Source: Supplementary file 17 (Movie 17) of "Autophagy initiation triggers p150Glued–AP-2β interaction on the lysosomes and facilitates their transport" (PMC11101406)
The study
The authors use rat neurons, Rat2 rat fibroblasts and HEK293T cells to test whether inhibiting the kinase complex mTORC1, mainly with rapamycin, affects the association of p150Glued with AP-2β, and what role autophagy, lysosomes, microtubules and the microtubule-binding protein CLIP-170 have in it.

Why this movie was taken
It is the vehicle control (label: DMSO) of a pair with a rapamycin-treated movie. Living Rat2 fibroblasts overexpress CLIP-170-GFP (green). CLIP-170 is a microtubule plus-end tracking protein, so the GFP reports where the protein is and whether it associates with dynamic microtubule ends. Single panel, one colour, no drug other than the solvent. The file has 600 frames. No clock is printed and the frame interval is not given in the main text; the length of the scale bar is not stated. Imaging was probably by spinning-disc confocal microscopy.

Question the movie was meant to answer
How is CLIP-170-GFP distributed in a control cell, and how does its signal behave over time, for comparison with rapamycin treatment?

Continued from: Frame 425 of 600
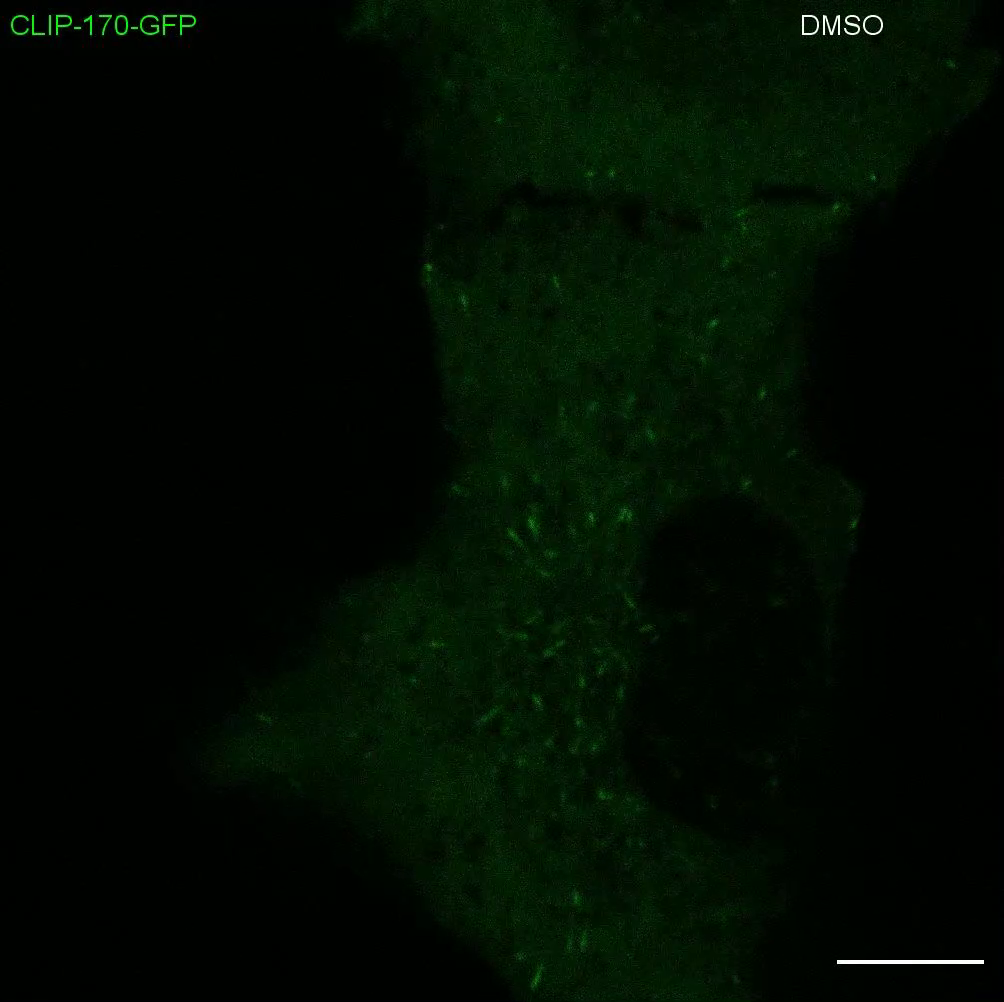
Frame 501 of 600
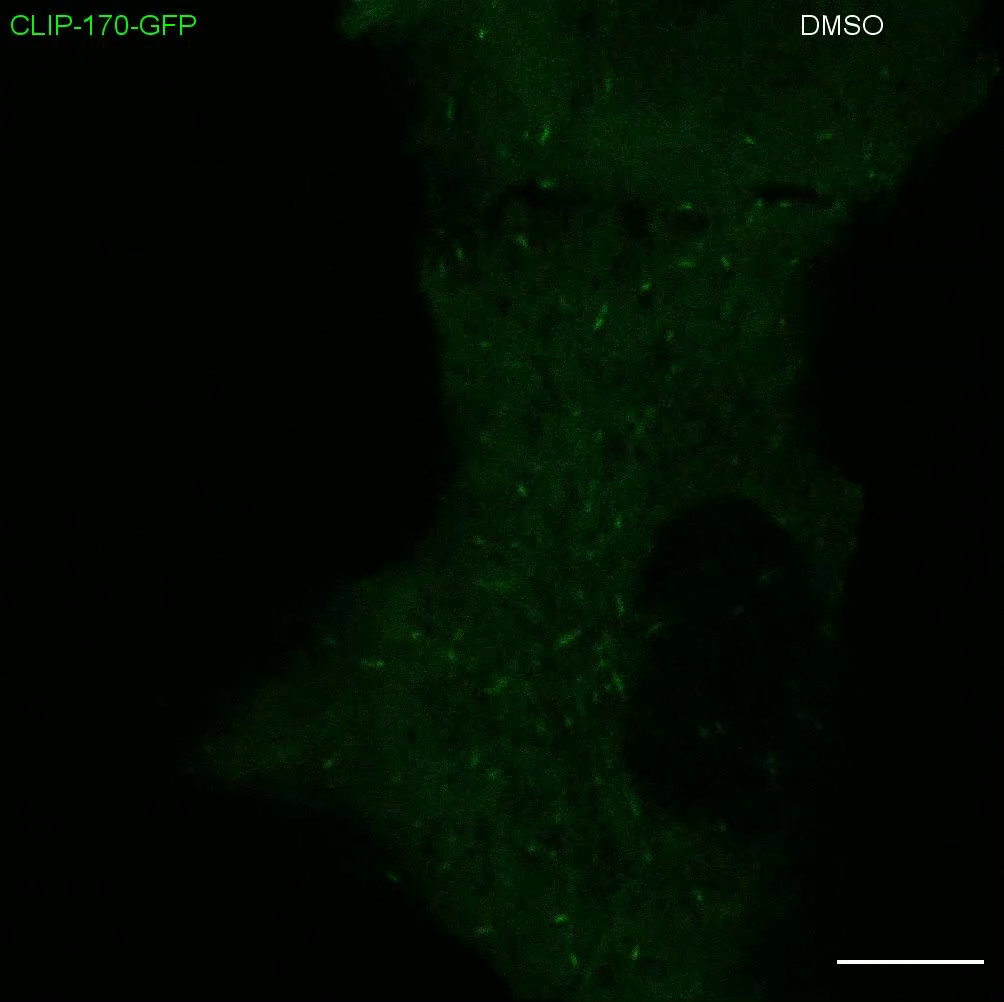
Growing microtubule ends have spread back out from beside the nucleus, so the crowding seen earlier was temporary. The perinuclear comets thin out, many small ones reappear there late in the interval, and they become sparser again by its end. Meanwhile, comets occupy the base of the protrusion, many aligned with its axis, and the cytoplasm below the cell-cell boundary is repopulated. This sequence fits repeated rounds of growth from the presumed organizing centre, although individual tips cannot be followed all the way outward here.

The upper cell regains bright comets early and still has several at the end. Its earlier shortage was therefore probably a lull in growth or a focus change; bleaching alone would not reverse. The stalled spot at the bend of the lateral edge is lost while short comets occupy the nearby corner, consistent with replacement of stopped tips.

CLIP-170 remains on short segments above a largely steady cytosolic pool, so this control cell keeps its plus-end pattern while the sites of growth shift.

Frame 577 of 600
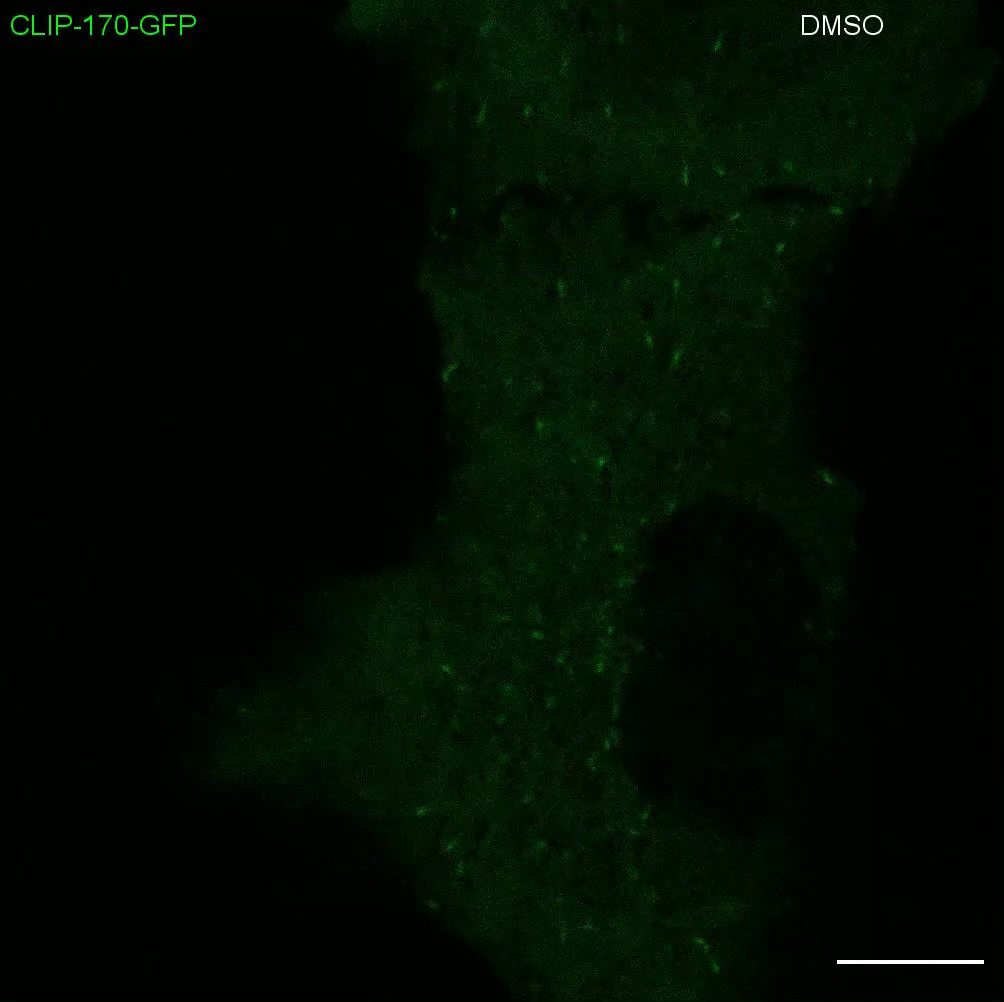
Another round of microtubule growth passes through the lower cell toward the cell-cell boundary. Growing tips marked by CLIP-170 first appear in numbers above the nucleus, then a group of bright comets builds up just below the boundary near its free corner. By the end this group has thinned, leaving separate comets between the dark gaps and at the corner. The order fits outward growth followed by loss at the margin. Single comets can be followed climbing for part of the way, but not from the nucleus to the boundary.

Beside the upper nuclear edge, one unusually long dash appears, then parts into a leading comet and a bent rear piece, so it was probably tips overlapping on a path curved around the nucleus rather than lasting lattice coating. Small comets persist along the nuclear side, consistent with continued supply, while the protrusion again loses most of its comets. Dashes over the nucleus also become scarce, so a slight focus change may contribute to local losses.

CLIP-170 stays on short segments, but the comets are now clearly shorter and dimmer than at the start. They also advance only about three fifths as far per frame, if frames are evenly spaced. Bleaching alone would dim comets without slowing them, so microtubule growth itself has probably slowed in this DMSO control.

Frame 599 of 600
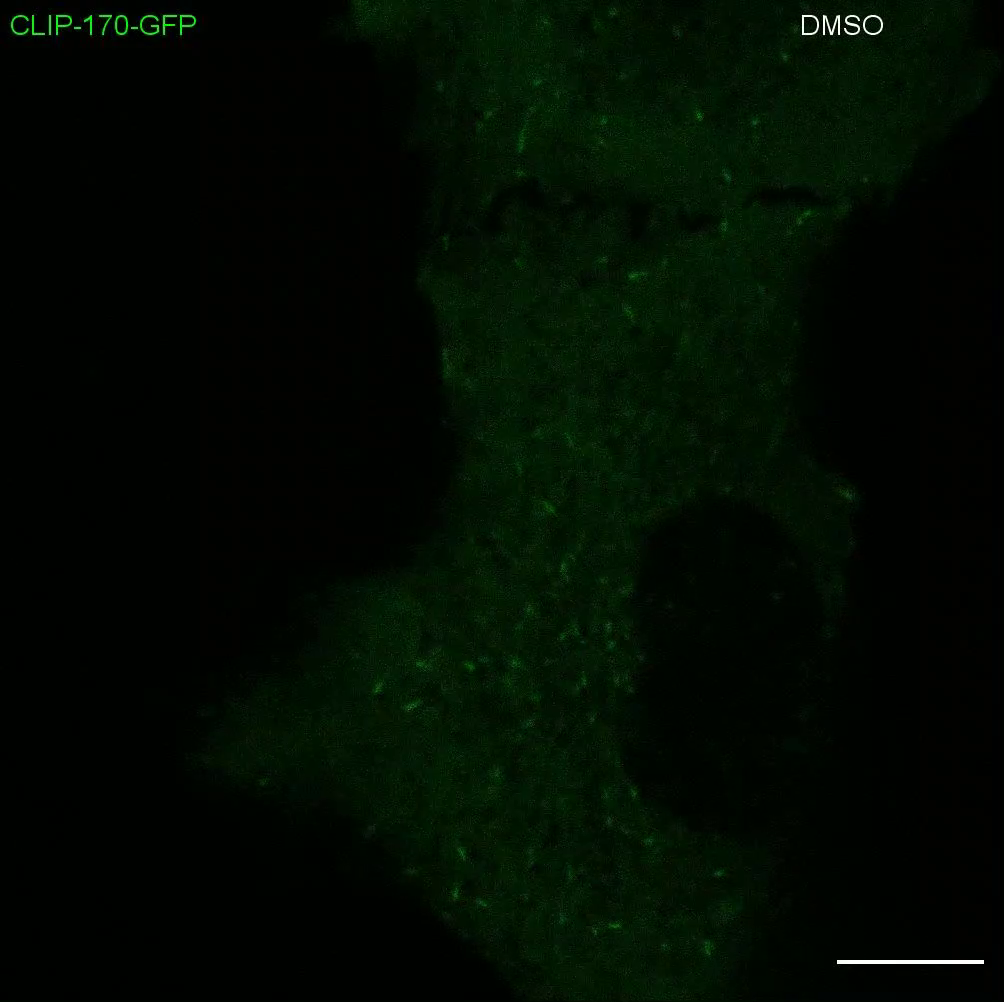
Microtubule growth is dying down between the nucleus and the cell-cell boundary while it picks up again toward the protrusion. Mid-cytoplasm, one comet brightens and is accompanied by a second, then both are lost within a few frames, so growth there was short-lived or the tips left focus. Nearer the boundary, a comet creeps outward and gradually dims. One at the lateral edge stays bright almost in place, then becomes thin and weak, as expected for a stalling tip releasing CLIP-170. The comets gathered under the dark gap near the free corner also thin out.

Meanwhile several bright comets now occupy the base of the protrusion, though its tip stays largely diffuse, and others persist beside the nucleus and in the lower end.

To the end, this DMSO cell keeps CLIP-170 on short plus-end comets, but not at a constant level. Fewer comets are detected than at the start, and they are shorter, dimmer and slower, while the cytosolic pool has fallen by only about a sixth. Perinuclear numbers are nearly unchanged, so most of the loss lies in the periphery; slower growth, focus and bleaching could all contribute. The baseline for rapamycin thus drifts with time, and this movie does not test mTORC1 dependence or p150Glued recruitment.

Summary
Growing microtubules in these fibroblasts carry CLIP-170-GFP on short stretches near their ends, above a diffuse cytosolic pool. From other work, CLIP-170 binds briefly near fresh tubulin, so each comet reports growth and fades when growth stops. In the lower cell, nearly nine in ten tracked comets move outward throughout the movie, from a focus beside the nucleus that is probably an unlabelled organizing centre; a compact patch there breaks into diverging comets (about 225–262). At the cell-cell boundary and free edges, some comets turned and followed the margin (45–91), while others dimmed on arrival (109–223). Losses also occurred mid-cytoplasm (109–129). Perinuclear crowding rose and fell modestly (about 407–503), though single tips could not be followed throughout. Meeting tips usually separated or overlapped briefly, which explains several unusually long or bright dashes.

Over the whole movie comets become fewer (about 128 to 84 detected per frame), shorter and dimmer. The brightest lose about a quarter of their signal, the cytosol about a sixth. Comets also advance about 40% less per frame, if frames are evenly spaced, and most of this slowing comes before frame 250. Fewer comets are seen chiefly at the boundary and in the protrusion, not beside the nucleus.

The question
In this control cell, CLIP-170-GFP is partly cytosolic, largely excluded from the nucleus, and concentrated in short, moving comets that fit growing microtubule plus ends. Frame 1 shows the distribution; the sequence from 11 to 59 shows movement, turning and loss, and later frames show continued turnover. There is no lasting lattice coating, but comets weaken and slow, so the baseline is not constant. The paired rapamycin movie also loses comet number and brightness with time, so a late frame of either should not be read as a drug effect; matched elapsed times and replicates are needed. The movie answers the descriptive question clearly, but absolute speeds need the frame interval and scale. It cannot test mTORC1 dependence or p150Glued recruitment.

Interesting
First, comets slow, shorten and dim together. Bleaching dims but does not slow, so growth has probably slowed too; I am fairly sure of the change, not its cause. Light damage, a temperature change or altered tubulin supply are possible, and loss of dashes over the nucleus late on suggests some focus drift. Timed EB3 and tubulin imaging at lower light dose, with focus locking, would separate these.

Second, microtubules turn along the cell-cell boundary, as along free edges (45–91), while some head-on arrivals fade (109–155). The contact cortex may guide or capture tips. Turning is fairly clear; the mechanism is speculative. Tubulin and membrane labels, with N-cadherin or CLASP depletion, could test it.

Third, comets repeatedly enter a passage between the small boundary gaps, often from the upper cell (155–331, 355–385). Those small gaps fluctuate without clear lasting growth, whereas the gap at the far end of the boundary from the large one at least doubles in area. The contact may be loosening there; I am fairly sure of that widening, less so of interlocking cell fingers at the passage. Z-stacks with differently labelled neighbours would reveal the geometry; nocodazole would test whether microtubules matter.

